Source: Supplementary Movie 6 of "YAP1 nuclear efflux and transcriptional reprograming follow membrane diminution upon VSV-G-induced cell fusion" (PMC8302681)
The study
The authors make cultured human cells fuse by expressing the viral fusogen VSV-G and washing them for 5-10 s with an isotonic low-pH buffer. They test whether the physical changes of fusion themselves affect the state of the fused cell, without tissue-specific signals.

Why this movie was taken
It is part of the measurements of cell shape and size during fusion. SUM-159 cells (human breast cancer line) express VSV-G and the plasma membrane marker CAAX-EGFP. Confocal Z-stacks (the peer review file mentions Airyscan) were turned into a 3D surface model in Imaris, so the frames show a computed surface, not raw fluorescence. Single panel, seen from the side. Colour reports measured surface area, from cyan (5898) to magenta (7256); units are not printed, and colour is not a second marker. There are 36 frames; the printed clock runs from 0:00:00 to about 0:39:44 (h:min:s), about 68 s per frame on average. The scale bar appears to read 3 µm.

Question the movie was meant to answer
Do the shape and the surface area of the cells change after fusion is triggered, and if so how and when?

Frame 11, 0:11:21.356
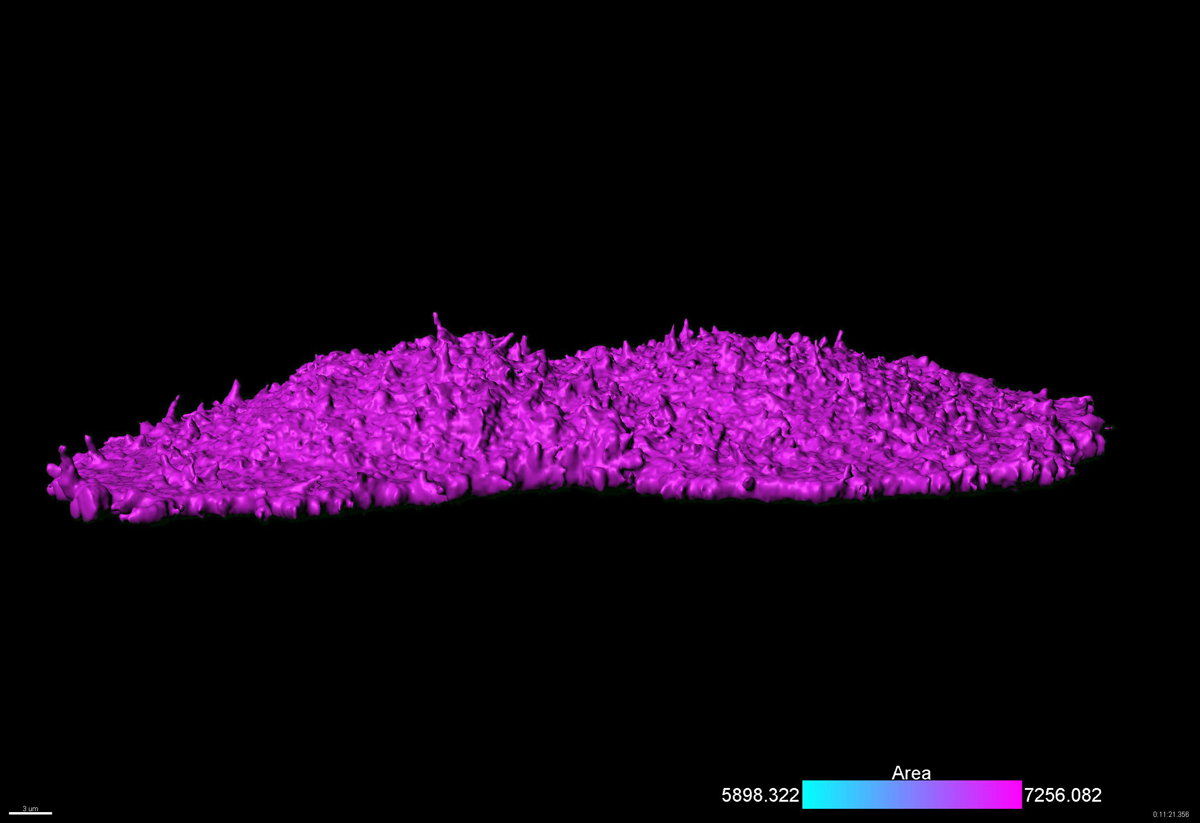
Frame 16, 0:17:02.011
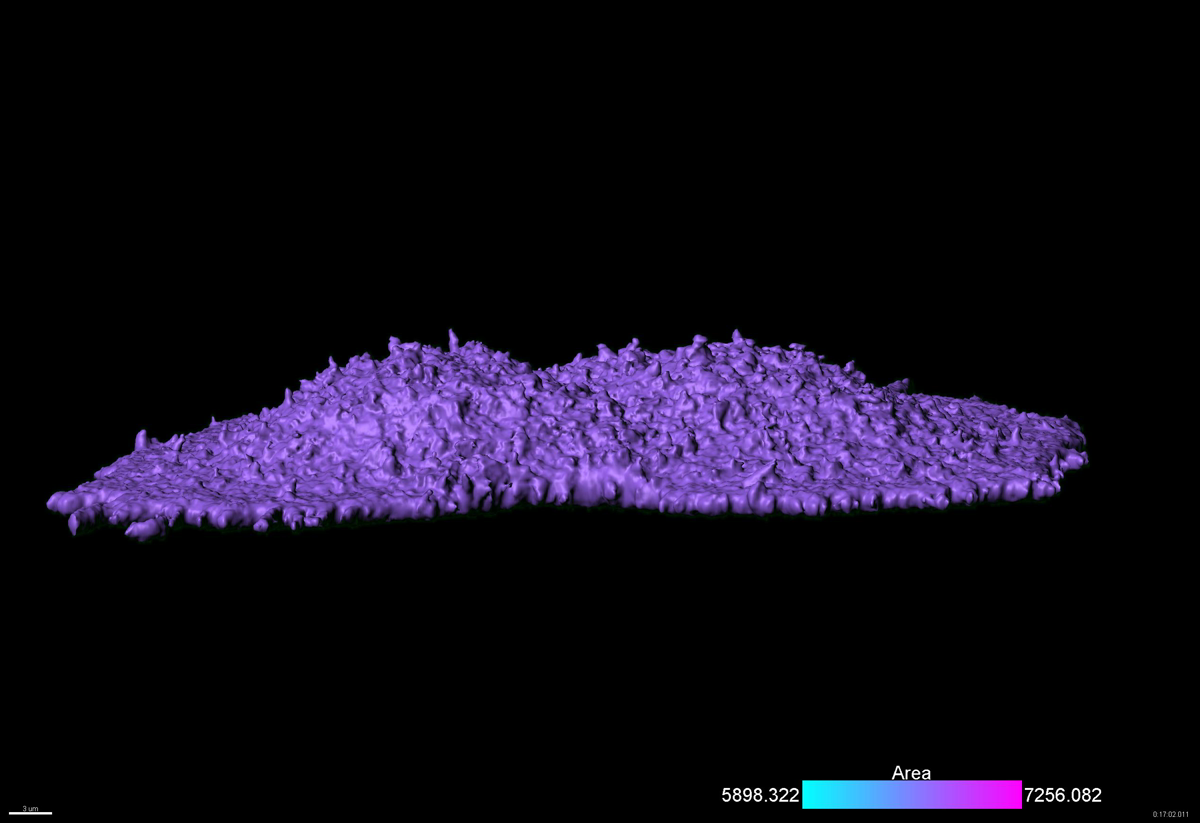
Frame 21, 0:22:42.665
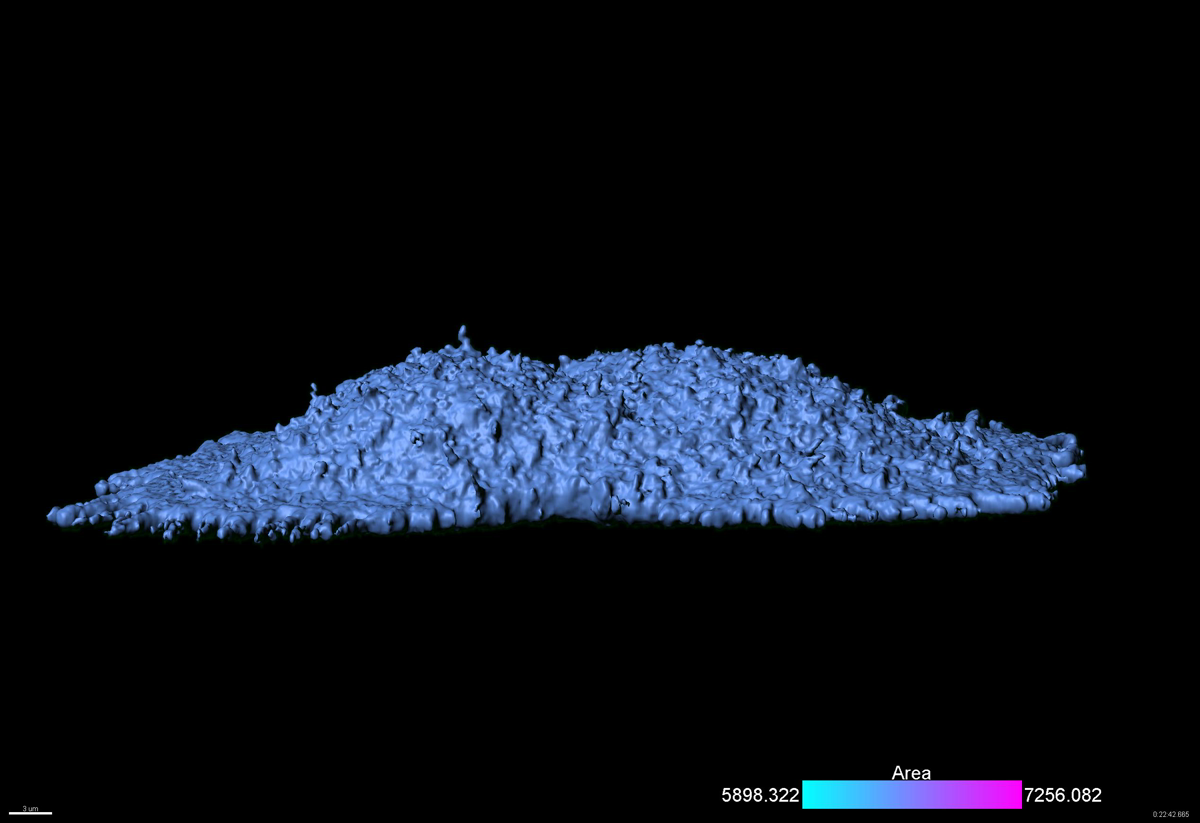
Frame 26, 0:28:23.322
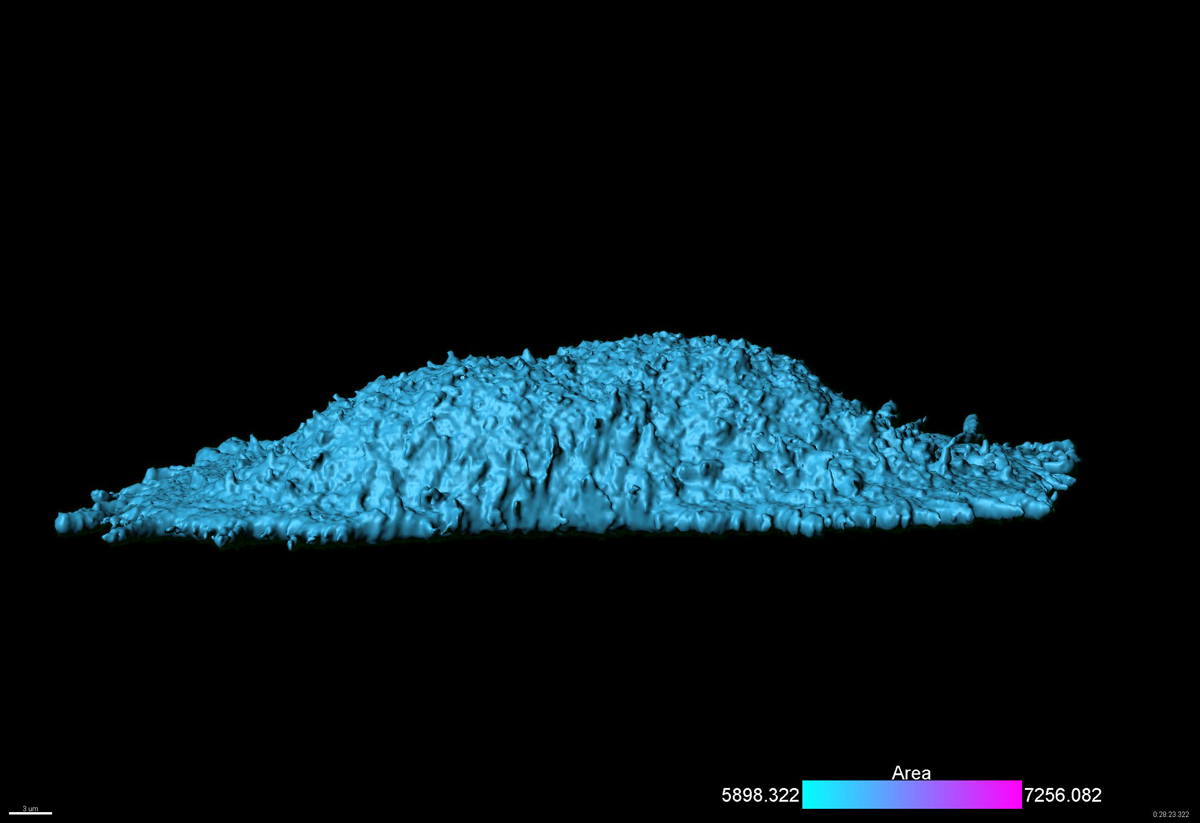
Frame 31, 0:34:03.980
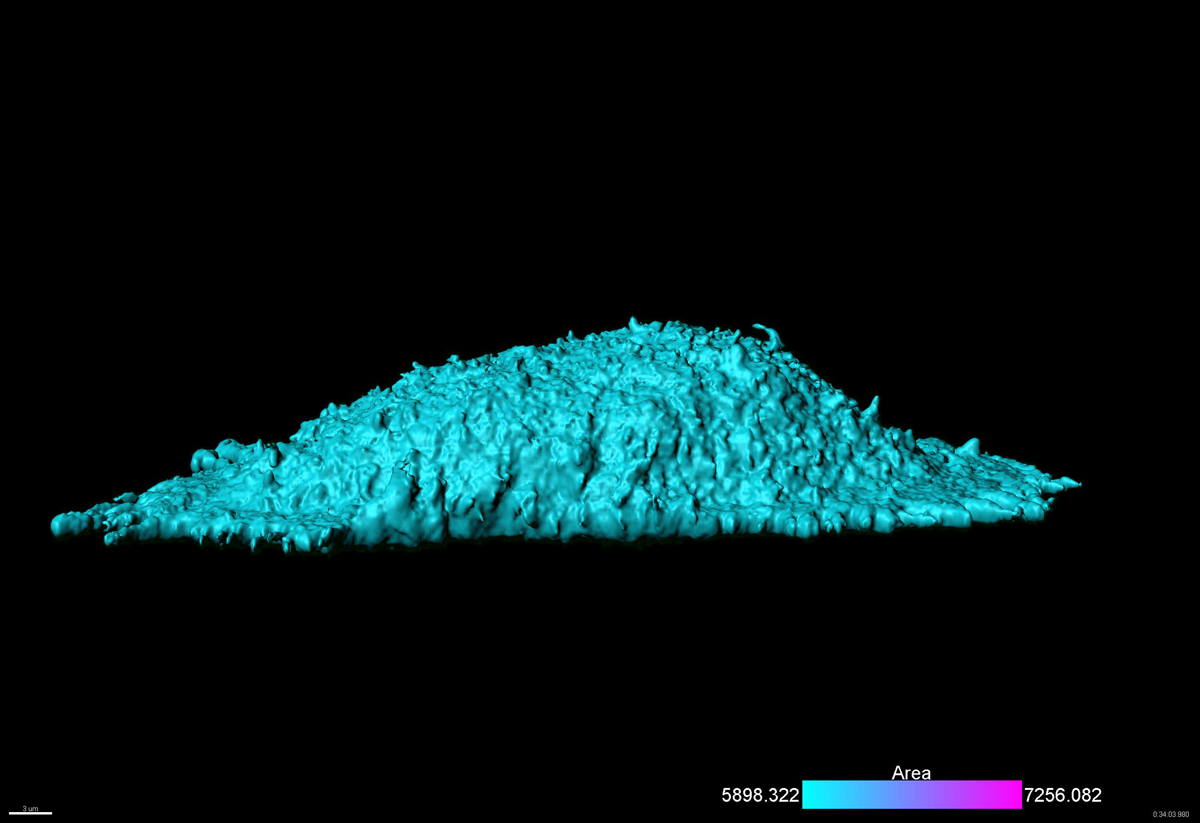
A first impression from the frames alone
Surface loss starts while the two-dome shape is stalled. Frames: measured area steps down between frames 10 and 11 and keeps falling, while the saddle changes little until about frames 19-20 and disappears only around frames 26-28. Geometry: two domes merging into one would remove surface only when the saddle fills, so it cannot explain the early loss. If the basal face, which is included in the model, stays nearly constant, the fractional loss on the free surface must be larger than the reported figure of almost one fifth. Inference: the cell may first take up or flatten spare membrane, and only then have a cortex tense enough to pull the domes together, so area loss could help cause rounding instead of following from it. Dimming or smoothing of the surface model could mimic part of the loss.

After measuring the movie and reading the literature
Surface shrinks before the central dip fills
In the one fused cell pair shown (1 of 1), the measured surface falls about four to seven minutes before the dip between the two domes fills, but the cell is already changing shape elsewhere, and whether surface loss helps to round the cell was not tested.

What is missing comes first. One pair has area per frame. No second pair, no unfused washed cell in 3D, no model settings, and no measurement of uptake or tension in this cell could be examined.

In that pair (1 of 1) the order named by the first reader is real. Area reaches about 7270 by frames 7-10 and falls by 18%, 61% of it by frames 19-21. The midpoint is frame 18 for area and 22-25 for the saddle; area leads in 15 of 15 combinations of smoothing and threshold, by 4 to 7 frames. Saddle filling therefore cannot explain the early loss, and it holds only about 1% of ridge length.

The stall is not real. The saddle lost most of its depth in frames 1-5. In frames 10-20 the flanks thin, the indentation of the front edge halves and the thick part of the body narrows from 723 to 603 px. The side-view footprint shortens too, so a constant basal face is not supported. Two results speak against a simple counter-story in which area just follows shape: flanks thinned while area was rising, and the drop of the flanks below the core, a measure free of base drift, lags area by 3-4 frames. Area also fell by 3% between frames 1 and 2, while the saddle was filling. Area thus leads the later, not the earlier, shape change.

What removes the surface is inferred. Outline spikes appear in frames 5-10 and go by frame 13, with about four fifths of the fall to come; fine texture falls somewhat and may matter. The paper makes endocytosis likely: 15% mean loss, sensitive to PitStop2; in Supplementary Fig. 7 internal vesicles rise between about 7 and 28 min in fused cells and not in washed cells without VSV-G. Hidden geometry and surface settings remain possible contributors.

The paper states protrusions, then falling area 'after several minutes', but does not set area against shape. Its still times do not fit the movie clock. Another fused group fills its saddle only partly in 33 min and keeps its footprint. Membrane removal that supports contractility is known in the zebrafish yolk syncytium, and uptake that flattens a surface in fly epithelium.

Conclusion: a genuine lead of area over saddle in one pair; that membrane loss tenses the cortex and causes rounding is untested. Exported free and basal area with shape, with and without uptake, in many pairs would decide.

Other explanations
1. Smooth geometry (flank thinning, notch closure, footprint retraction) as main cause, about 15%; likely a contributor. For: footprint length -6 to -13%; flank thickness has the same midpoint as area. Against: flanks thinned in f3-8 while area rose; flank drop lags area by 3-4 frames; top outline length rose 1.5-3.8%. Hidden depth prevents a calculation.
2. Surface-model artefact (dimming, threshold, focus, smoothing) as main cause, about 12%. For: only a model is shown; f2-3 look smoother than f5-10; no threshold, smoothing or bleaching correction is given for this assay (reporting summary adds nothing). Against: core thickens by 39%; PitStop2 cells measured by the same assay lose no area on average. Not excluded for this pair. 
3. First reader's chain, membrane loss tenses the cortex and then pulls the domes together, about 8% as the main account. For: area leads the saddle by 4-7 frames in 15 of 15 settings and flank drop by 3-4. Against: much of the saddle and flank change came before the area fall; tension and cortex not imaged; rounding can be cortex-driven without it. Order alone cannot decide: untested, not excluded.
4. Saddle filling causes the early area loss: excluded for this pair by order and size.

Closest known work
Nearest: PMC8302681 (source, opened): same pair, same fall, endocytosis as cause. Left as new: only the order of area against saddle and flank in one pair. PMC8585776 (opened): zebrafish yolk syncytium, Rab5ab-dependent membrane removal needed for contractility and surface tension; same direction of cause as the reader proposes, other system, macropinocytosis. PMC3753550 (opened): fly epithelium, dynamin-dependent uptake drives retraction of villous protrusions and flattening; no fusion. PMC11672324 (opened): membrane tension couples exocytosis and later clathrin uptake in wound repair; no fusion. PMC10165398 (opened): interphase rounding by actomyosin and ERM; no membrane uptake measured in passages read. PMC7156592, PMC10290115 (abstracts only): control of total area; no fusion.

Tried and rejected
Shading texture as a measure of spare membrane: depends on light and slope; coarse scales rise or stay, the finest core scale falls by about 20%, so no firm verdict. Outline spikes as the carrier: back to about 3 px by f12-13, too early for most of the fall. Flank thickness as proof that shape and area move together: weakened by the base-independent flank measure. Top outline length: uninformative about depth. Movie 3 lower section: segmentation broke, not used; upper section used for saddle only. Movie 7: by eye only. Movie 4: actin in U2OS, no area.

